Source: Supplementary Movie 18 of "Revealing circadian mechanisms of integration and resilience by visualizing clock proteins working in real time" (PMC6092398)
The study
The authors use high-speed atomic force microscopy (HS-AFM) to film single purified clock proteins from the cyanobacterium Synechococcus elongatus, and test whether KaiA's interaction with KaiC depends on how phosphorylated KaiC is.

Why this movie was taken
It is the low-phosphorylation half of a pair; the other movie uses 81% phosphorylated KaiC. Wild-type KaiC hexamers, about 27% phosphorylated, are fixed on silane-treated mica with their C-terminal (CII) side up, and KaiA is in the buffer (0.4 µM in the matching figure). There are no cells and no fluorescent label: the single panel is a height map, brighter meaning taller. The authors scored KaiA on a hexamer by eye, as a bright spot. An opening title card fades over the image. The card gives 10 frames per second; the printed clock runs from 0 to 9.9 s. Many file frames are repeats. Scale bar 25 nm.

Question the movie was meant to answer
Does KaiA bind these KaiC hexamers, and if so, how long does it stay and how long are hexamers left without it?

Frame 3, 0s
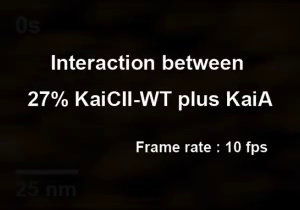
The system is the phosphorylation step of the cyanobacterial clock, reduced to two purified proteins. From other work, KaiC is an ATP-driven hexamer of two stacked rings, CI and CII, roughly 10 nm across. CII adds and removes phosphates at Ser431 and Thr432, and flexible C-terminal tails extend from its outer face. A KaiA dimer grips a tail, which is thought to pull the adjoining A-loop away from the ring, speed nucleotide exchange and favour autophosphorylation. Once KaiC is heavily phosphorylated, KaiB binds CI and sequesters KaiA, so KaiC dephosphorylates and the roughly 24-hour cycle restarts.

Here the hexamers are held CII side up, offering their tails to KaiA in solution, with no KaiB to capture it. At about 27% phosphorylation they resemble KaiC near the trough of its cycle, when KaiA's stimulation is most needed. The test is whether KaiA docks, seen as added height on a hexamer, and how long it stays and stays away. Frames 0.1 s apart would miss much briefer contacts.

At clock 0 s the binding state cannot be read: the title card hides all but a faint trace of the height map, so neither individual hexamers nor bound KaiA can be identified yet.

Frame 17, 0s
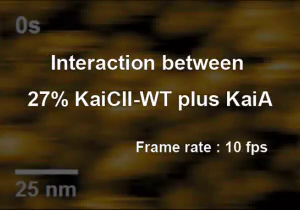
No clock time passes here: the whole field brightens because the title card is fading, so no KaiA has been seen to arrive. What emerges is the starting state, a crowded layer of KaiC on the mica with low gaps between particles. Many of the mounds are somewhat wider than a 10 nm hexamer, probably from tip broadening and close packing, and no ring or central pore is resolved.

Several mounds already carry a small, taller spot, which is what a KaiA dimer held by a C-terminal tail should look like. If so, KaiA was bound to some hexamers before recording began, as expected for weakly phosphorylated KaiC with KaiA free in the buffer. A tilted hexamer or a stray protein could look the same in a single scan. Binding would be supported if the extra height disappears and returns on the same hexamer while the KaiC beneath stays put.

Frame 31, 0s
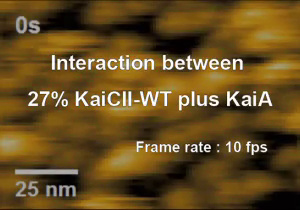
KaiC and KaiA did nothing new here: the clock still reads 0 s, and the same single scan is only becoming clearer as the title card fades. Every mound and taller spot keeps its place, so no binding or release can be scored.

The clearer view does show that the hexamers are not all alike. A minority carry a distinctly taller spot, some of them on neighbouring mounds, while many others are lower and plain. If the spots are KaiA, this is a snapshot of partial occupancy, as expected when dimers exchange between solution and the C-terminal tails, but one scan cannot separate frequent brief visits from rare long ones. Several tall spots are drawn out along the scan lines, perhaps because a KaiA dimer held by a flexible tail moves under the tip, though scanning alone can also smear tall features. The plain hexamers matter as much as the occupied ones, since arrivals should show on them.

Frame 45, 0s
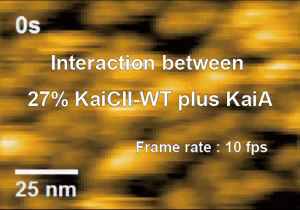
KaiC and KaiA still show no change: the clock remains at 0 s, and every mound and taller spot holds its place and shape while the image brightens evenly as the fade ends. The added brightness is therefore not height gained by KaiA docking.

This same scan, now close to full contrast, is the baseline. Candidate KaiA-bearing hexamers stand out from plainer neighbours, though lettering still covers part of the layer. Any KaiA already bound here arrived at an unknown time, so these first visits can give only a minimum stay, and the plain hexamers only a minimum empty time. Complete stays and gaps need both their start and end to fall within the coming 9.9 s.

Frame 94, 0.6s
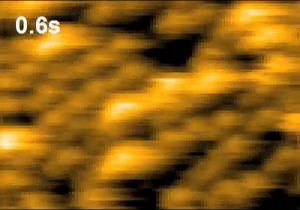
KaiA appears to be exchanging on KaiC within tenths of a second while most of the hexamer layer stays put. Beside the large gap, one particle has a tall spot at 0 s, only faint streaks at 0.2 to 0.3 s, and is as plain as its neighbours from 0.4 s. This is the first candidate release: a KaiA dimer probably let go of a C-terminal tail, leaving the hexamer open to another. A second spot, low in the layer at its edge, is tall at 0.1 to 0.2 s and gone by 0.5 s.

On a central hexamer just below the first, the spot weakens to streaks at 0.3 to 0.4 s and is tall and compact again by 0.5 s. That could be release and rebinding, or one tethered dimer moving under the tip. A spot near the upper left end of the layer rises by 0.1 s, a possible arrival.

Spots at the left edge and on the lower central hexamer persist throughout, so stays differ, or some spots are not exchanging KaiA. Mounds close to 10 nm now stand out in rows, so the earlier broad ones were probably merged neighbours.

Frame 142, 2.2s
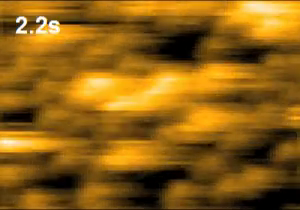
KaiA now shows traffic in both directions on KaiC, with two clear arrivals. Just right of centre, a hexamer plain through 1.4 s is streaky at 1.5 s, tall at 1.6 s, nearly lost at 1.7 to 1.8 s and tall again from 1.9 s to the present. A dimer from solution probably caught a C-terminal tail; the dip could be movement on the tail, or release and quick recapture. Just left of the central group, another plain hexamer gains height at 2.0 s and is fully tall by 2.2 s. Within the central group, one spot becomes much taller between 0.8 and 1.0 s.

Toward the right end of the layer, a spot present since 0 s lasts to 1.2 s, is gone at 1.3 s and does not return, a likely release. Above the left-edge spot, extra height appears at 1.2 s and is gone by about 1.6 s, a complete visit of only about 0.4 s.

The left-edge, lower-central and upper-right spots persist, so stays vary, or some of these are not KaiA. Mounds blur after 1.6 s, making faint fading harder to score.

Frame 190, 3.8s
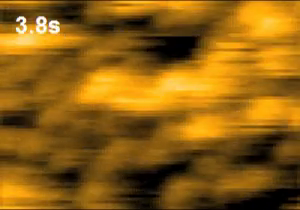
KaiA is turning over on both short- and long-occupied KaiC hexamers. The left-edge spot, present since recording began, weakens at 3.1 s and is gone at 3.3 s. The long-lived lower-central spot is full at 3.1 s, a streak at 3.2 s and absent at 3.3 s, leaving lower mounds that stay plain to 3.8 s. These losses strengthen the case that both were KaiA dimers releasing C-terminal tails, after apparent stays of at least about 3.2 s, although rapid rebinding could have extended them.

KaiA also arrives. The right-end hexamer vacated at 1.3 s is raised again from 2.8 s, so it stood empty for about 1.5 s. Below it, a plain hexamer gains height at 3.0 s and is tall by 3.8 s. Two more toward the left end, one high and one low in the layer, rise at 3.1 and 3.3 s and remain. Beside the large gap, extra height starting at 3.0 s wavers between compact at 3.5 s and streaky at 3.8 s, perhaps a moving tethered dimer. The hexamer left of the central group, occupied from 2.0 s, stays tall, but the rest of that group is too merged to count individual dimers.

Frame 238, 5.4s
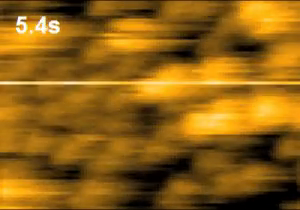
KaiA leaves three KaiC hexamers within half a second. A hexamer on the lower left of the merged central group, raised since 0 s apart from brief dips, drops at 4.2 s. Its upper-left neighbour, occupied since 2.0 s, is streaky at 4.3 s, last raised at 4.5 s and plain at 4.6 s: a complete apparent visit of about 2.5 s. The streaky spot on the right of the large gap, raised since 3.0 s, goes at 4.5 s after about 1.5 s. The first two sites stay low through 5.4 s.

Left of the large gap, a plain area becomes tall at 4.5 to 4.6 s and stays raised but often streaky to 5.4 s, a probable arrival. Below the vacated central pair, a plain hexamer is tall only at 4.7 s, perhaps a contact lasting about one scan.

KaiC itself may also shift here, because the large gap becomes shallower at the same moment, a gap lies open to its right once the streaky height has gone, and the gap at the left end fills by 5.1 s. This weakens my earlier view of a fixed layer, and spots beside the large gap are less secure evidence of KaiA.

The upper-right, lower-left and lower-right spots persist. The line across the layer at 5.4 s is a scan disturbance, not KaiA binding.

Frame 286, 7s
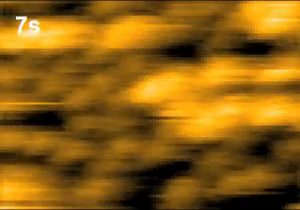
KaiA keeps occupying KaiC while a KaiC vacancy reopens. At the left end, where a gap lay until about 4.4 s and then filled, the layer is at mound height at 5.9 s, deep at 6.0 s and stays open. A weakly held hexamer probably detached or stepped aside within about a tenth of a second. The shallow gap left of the central group stays where it was, so nothing shows a vacancy being passed along the row. This is not KaiA release, which should leave the KaiC beneath in place.

The clearest arrival is at the upper left, where height rises at 6.1 to 6.2 s and remains to 7 s. In the central group, height bridges the two raised rows abruptly at 6.1 s and stays, through KaiA arrival or hexamers moving together. The right-end spot, raised since 2.8 s, merely wavers in height, so it is one long or repeatedly renewed occupancy, not a short visit. The spot left of the large gap alternates between streaks and a compact form, ending tall, as a tethered or rapidly rebinding dimer might. The upper-right and lower-left spots persist. The scan at 5.7 s is smeared throughout and cannot be scored.

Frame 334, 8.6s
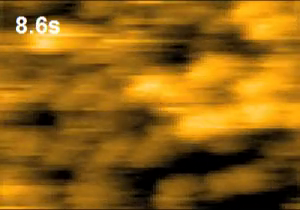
KaiA returns here to a KaiC hexamer that stood empty for seconds. At the left edge, the hexamer just above the deep gap, visited earlier from 1.2 to 1.5 s, stays plain for about 6 s and turns tall at 7.8 s. Its height is fullest to 8.3 s, then thins to a streak at 8.6 s without clearly returning to the plain level, so the visit has weakened but not certainly ended. A dimer probably caught a C-terminal tail and is now moving on it, or is releasing and being recaptured. Just across that gap, height flickers: raised at 7.6 s, low at 7.7 s, raised at 7.8 s and low at 7.9 s. These look like separate contacts of about 0.1 s, near the limit of what these scans can catch.

The spot left of the large gap turns streaky, becomes compact at 8 s, then breaks into weak streaks by 8.6 s, possibly KaiA loosening. The lower-left spot sinks at 8 s and recovers by 8.3 s, so its long occupancy may include rebinding.

KaiC also moves: below the central group, separate gaps join into a lasting trench from 7.4 s, through hexamers shifting or detaching. The upper-right spot persists.

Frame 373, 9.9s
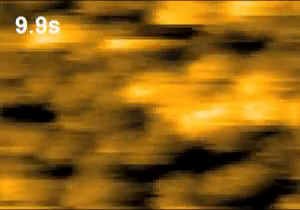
KaiA makes its clearest short visit in the lower right: a low, plain KaiC hexamer beyond the trench is tall at 9.3, 9.4 and 9.5 s and plain again at 9.6 s, while the mound stays in place. A dimer probably caught a C-terminal tail and let go after about 0.3 s. The left-edge hexamer above the deep gap, only streaky at 8.6 s, is raised again to 9.3 s, so its visit from 7.8 s lasted about 1.6 s, as one wavering dimer or quick rebinding. At 9.4 s it drops below the plain level and the gap spreads into its place, so KaiC may have left with KaiA.

The spot left of the large gap is compact again at 8.7 s, so its weakening at 8.6 s was not a lasting release. At 9.3 to 9.4 s its height spreads toward the gap, which partly fills and reopens at 9.5 s, probably as KaiC shifts and returns. New height at the top from 9.6 s, as the upper-right spot fades, is ambiguous.

Overall, KaiA seems to exchange on weakly phosphorylated KaiC, with apparent occupancies from about 0.1 s to 8 s: the site right of centre has stayed tall since 1.9 s. The left-edge and lower-central sites vacated at 3.3 s have stayed empty for about 6.6 s. Only comparison with the 81% movie can show whether phosphorylation changes this.

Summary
KaiA supports the clock's phosphorylation phase. In other work, a KaiA dimer grips a C-terminal tail of a KaiC hexamer and promotes autophosphorylation in CII. Here weakly phosphorylated KaiC presents its tails to KaiA in solution, and taller spots on hexamers are the probable bound dimers. Some hexamers carried spots at 0 s, and one lost its spot by 0.4 s. A hexamer right of centre gained one at 1.5–1.6 s that, after a dip at 1.7–1.8 s, stayed tall to 9.9 s. Another, left of the central group, was occupied from 2.0 to 4.5 s. Two spots present from the start, at the left edge and lower centre, were gone at 3.3 s and never returned. One left-edge hexamer was tall from 1.2 to 1.5 s, plain for about 6 s, and raised again from 7.8 to 9.3 s. A lower-right hexamer was tall only from 9.3 to 9.5 s. KaiC also rearranged: gaps changed from about 4.5 s, a gap at the left end reopened at 6.0 s, and a trench opened at 7.4 s. Exchange therefore took place on a layer that was only partly fixed.

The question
The movie answers this largely. KaiA probably does bind these hexamers, repeatedly and reversibly: the best evidence is the 2.0–4.5 s visit, the losses at 3.3 s, the two left-edge visits and the 9.3–9.5 s visit. Complete apparent stays last about 0.1–2.5 s, but several occupancies outlast them: at least 3.2 s for the two early spots, about 7 s at the lower right and about 8 s right of centre. Unseen rebinding may extend any of these. Empty times run from about 1.5 s at the right end to about 6 s at the left edge, and at least 6.6 s where the early spots were lost. Blur, merging and KaiC movement prevent reliable averages.

In the paired 81% movie, raised height covers only about 3–5% of the layer, against about 19–23% here on the same relative threshold, and complete stays average about 0.3 s against 0.5–0.6 s. That agrees with other evidence that KaiA prefers less phosphorylated KaiC (PMC5371392), but it compares one field with one field, on display scales that may differ. The paper's KaiA-free movie shows one enlarged hexamer at another scale, so it does not settle spot identity.

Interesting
First, probable KaiA occupancy becomes clustered: raised height roughly halves over the left part of the layer and nearly doubles over the right half, while plain hexamers on the right keep their height. A KaiA dimer, which can bind a tail at each of two sites, might link or pass between neighbours; spots also sit on adjacent hexamers in the paper's other movie of wild-type KaiC with KaiA. Confidence is low, because raised KaiC would look similar. Compare clustering with random placement, at sparse KaiC density and with KaiA limited to one tail-binding site.

Second, spots often become streaky before vanishing or turning compact again, as at 0.3, 3.2 and 8.6 s. Structural work describes a flexible "tethered" KaiA held about 3.5 nm from the ring and a closer "engaged" form (PMC3161067), so streaks could be a tethered state that favours quick recapture. Confidence is low to moderate, since the tip may cause it. Vary scan speed and force, and use KaiC lacking its C-terminal tails.

Third, KaiC gaps fill, reopen and merge, suggesting weak attachment, and at 9.4 s a left-edge hexamer seems to go along with its KaiA. Confidence is moderate for rearrangement, low for any role of KaiA. Film the same layer before and after adding KaiA, with matched scanning force.

